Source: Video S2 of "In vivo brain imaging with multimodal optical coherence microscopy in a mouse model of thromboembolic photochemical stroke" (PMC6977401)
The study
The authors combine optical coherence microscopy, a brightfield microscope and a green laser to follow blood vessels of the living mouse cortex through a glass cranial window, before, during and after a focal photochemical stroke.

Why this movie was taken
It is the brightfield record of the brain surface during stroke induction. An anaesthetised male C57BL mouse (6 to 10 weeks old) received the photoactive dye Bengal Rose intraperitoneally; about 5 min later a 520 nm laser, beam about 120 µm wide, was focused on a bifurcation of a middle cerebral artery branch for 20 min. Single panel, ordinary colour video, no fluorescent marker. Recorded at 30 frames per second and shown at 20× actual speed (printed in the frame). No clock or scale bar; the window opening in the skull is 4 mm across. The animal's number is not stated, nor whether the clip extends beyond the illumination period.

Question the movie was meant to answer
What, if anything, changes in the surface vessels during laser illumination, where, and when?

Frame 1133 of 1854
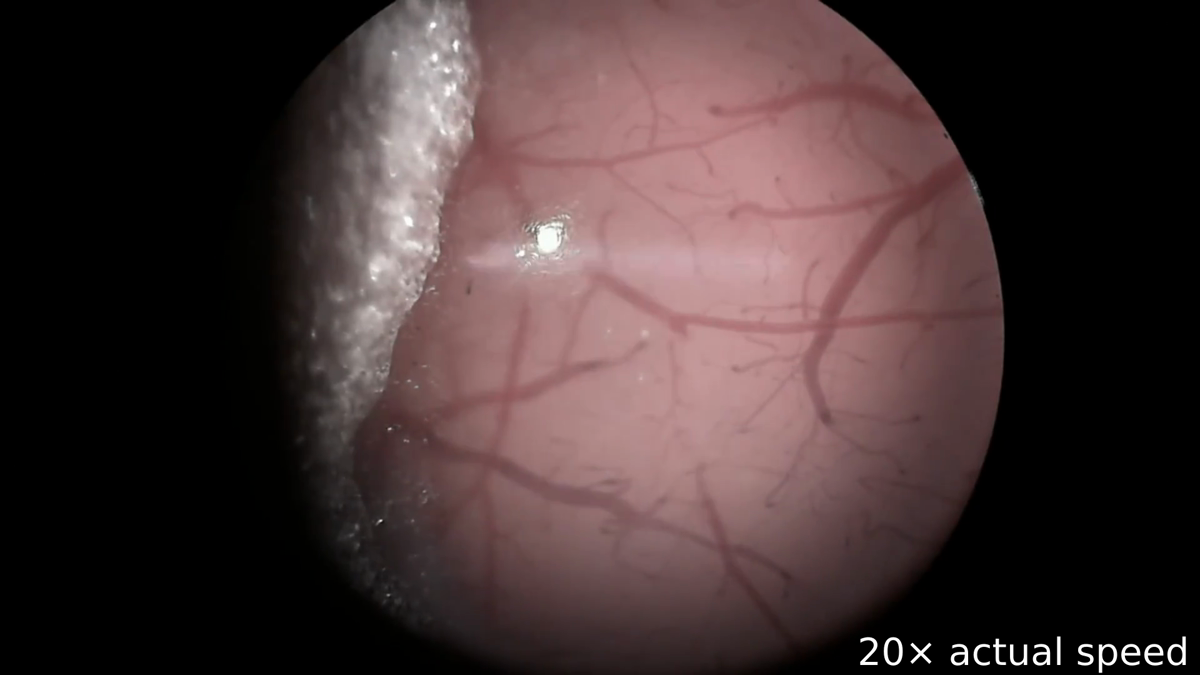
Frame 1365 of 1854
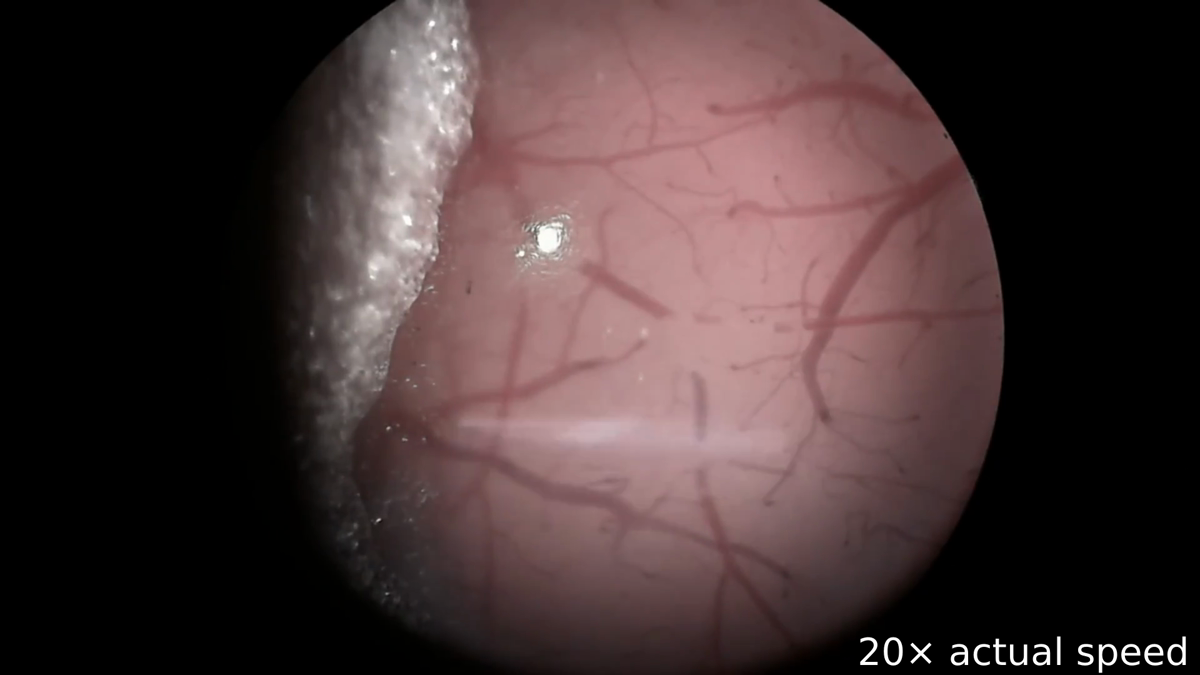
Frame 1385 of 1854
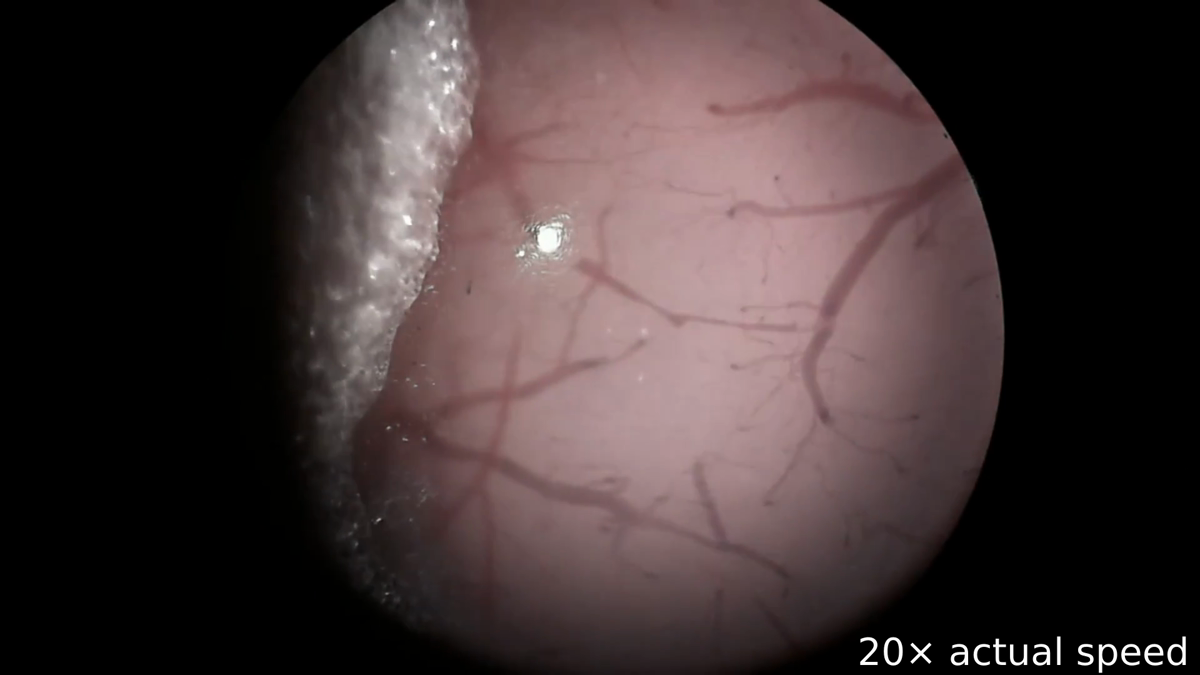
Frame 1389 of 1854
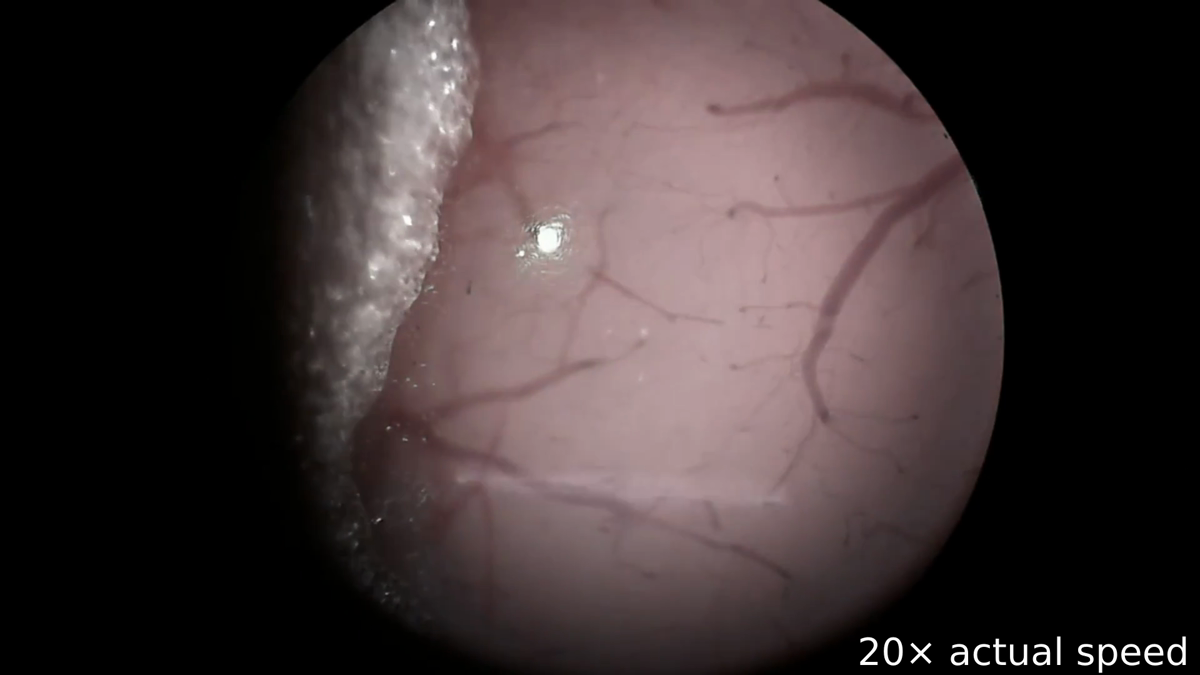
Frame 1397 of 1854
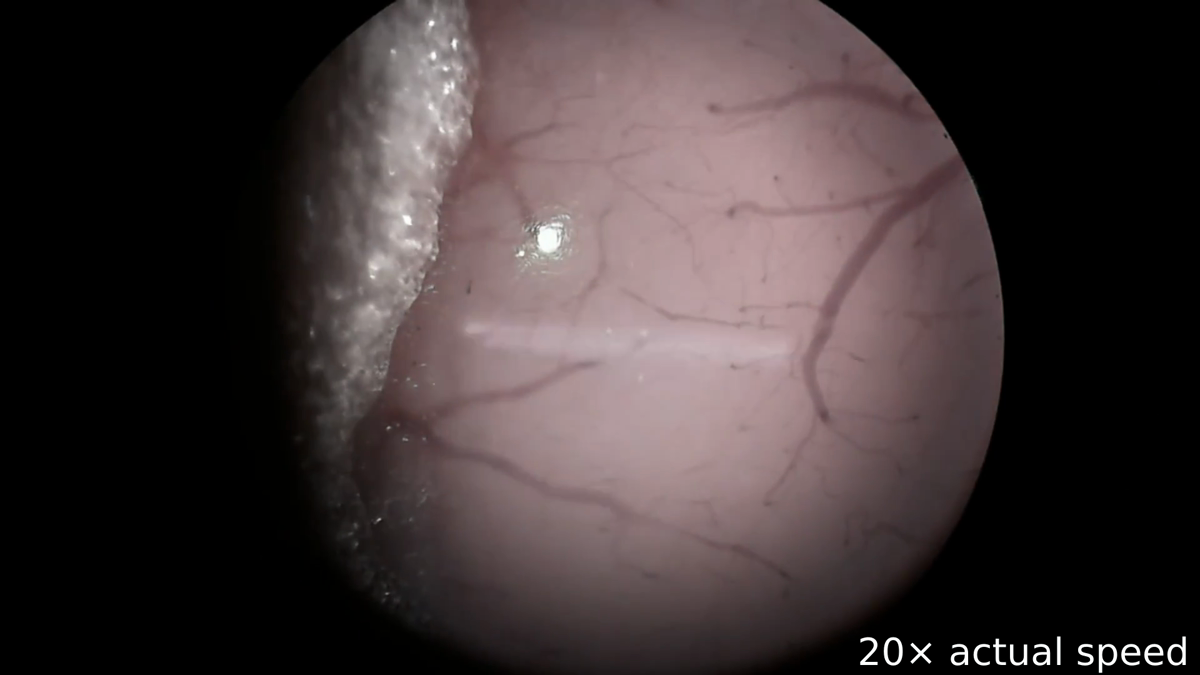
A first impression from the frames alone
Closure repeatedly runs up one branch, through the fork and out along the other. After reopening, the lower daughter's column shortens toward the fork (1006-1133), the fork then empties (by 1165) and the upper daughter breaks up outward (1165-1270). The order recurs after 1489, and again by 1853. Blood re-enters the lower daughter from its far end behind the gap (1165-1218, 1535-1641, 1800). My earlier estimate of about 1 mm/min is slower than the spreading-depolarisation speeds cited in the notes and far slower than usual electrically conducted vasomotor responses (established knowledge). Inference: a slow constriction may travel along the wall, or the meeting point between competing collateral supplies may shift. Both would give an orderly moving gap in red cells.

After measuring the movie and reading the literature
A pale plug slides through a brain artery
In one mouse whose brain artery was blocked by a laser, a stretch without visible red cells moved back up one branch, round the fork and out along the other, more like a plug carried through an open vessel than a wave of the artery squeezing shut.

What could not be tested comes first. The movie gives neither flow direction nor wall calibre inside the gap, and it cannot tell plasma from pale clot. The cause is therefore inferred, in one animal and one fork.

When the laser blocks the artery, the two branches beyond the fork depend on blood arriving from their far ends through neighbouring arteries. The first reader saw a bloodless gap run up the lower branch, through the fork and out along the upper one, and suggested either a slow wall constriction or a shifting meeting point between collateral supplies.

The movement is real. In kymographs the lower column retreats from s 378 at frame 990 to the fork at about 1134, after which the upper branch empties outward. A second slow run crosses the fork at 1489-1521. Two further shifts in the same direction (821-849, 1773-1781) are steps too quick to order. So the slow order is seen in 2 of 4 events, and the claimed third slow run by 1853 is not.

Several measurements favour a carried plug over closure. Red-cell clumps inside the gap move with the column edge in 2 of 4 episodes, which needs an open lumen, though the frames are few. In run 1 the column keeps its width until it disappears at 7 of 8 positions, while the same measure detects real narrowing in the whole-field blanching (trunk 16 to 9 px). In one window, 1057-1121, both gap ends move at similar speed and length stays at 137±5 px. An OCM image of M8, whose vessels match this movie rotated by 180 degrees, shows a pale tube of about column width in the matching branch; the identity is inferred and the time unmatched.

Other measurements count against it. Gap length is not conserved across the fork: 112 to 140 px in run 1, and 172 to 112 px in run 2. Refilling columns begin thin and widen within about 20 frames. All columns were already some 15-25% narrower than baseline. Side-branch inflow complicates the far edge. I therefore put the carried plug at about 72% and travelling constriction at 15%.

The speed is uneven, roughly 0.3-1.5 mm/min on an approximate scale, so a comparison with spreading depolarisation is uninformative.

The source paper already reports bidirectional clot migration in this very video and a no-flow site moving from distal to proximal, and marks such gaps as clots. Mixed and reversed flow beyond an occlusion is known in patients and rats. What remains is the order through the fork, its recurrence, and evidence, incomplete, that the gap is carried rather than squeezed.

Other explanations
Travelling wall constriction as the main cause: 15%. For: thin-then-wide refilling, general narrowing, unequal edge speeds at the fork. Against: steady width before loss at 7 of 8 positions, clumps moving inside the gap, uneven speed, pale wide tube in OCM.
Solid pale thrombus (authors' reading): not separable from plasma in brightfield and included in the leading reading, about 30% as its main content. For: OCM near the laser shows scattering material in the lumen. Against a rigid clot: the lower column advances about 90 px or more in 4 frames (965-969), and the gap passes a fork.
Separate, independently changing ends (washout and side-branch refill, no carried plug): 11%. For: unequal edge speeds, stepwise far edge.
Optical artefact: under 2%.

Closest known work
PMC6977401 (source, opened) is nearest: same movie, bidirectional clot migration. Left as new: the order lower-fork-upper in 2 slow runs, its 4 occurrences, and the test of carried plug against wall closure, in one animal.
PMC8795216 (opened by passages): patients show anterograde, retrograde or both directions beyond a clot, sometimes meeting at a bifurcation; CT contrast, no gap tracking.
PMC7067739 (opened by passages): reversed flow in pial branches after distal MCA occlusion in rats and slow narrowing to about 80%; no moving gap.
PMC6992450 (opened by passages): photothrombosis of an MCA branch in mice, with collateral supply, flow reversal and reperfusion; no red-cell gap.
PMC7812510 (opened by passages): spreading depolarisations in rat photothrombosis; bears on the blanching only.
Seven searches found no report of a gap crossing a fork; open-access titles and abstracts only.

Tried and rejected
Conserved gap length as a general rule: rejected; it holds in one window only (1057-1121) and fails across the fork in both slow runs. Gap length after 1209 and 1521: unusable, saturates at the vein crossing. Prior narrowing: not found at 7 of 8 positions in run 1, with a positive control; untested in the other episodes. Seeing walls in brightfield: gap matches tissue (about 1.00-1.03 of flanks), so undecided. Order of blanching across five regions: too noisy for a wave speed. Other movies: wrong modality.

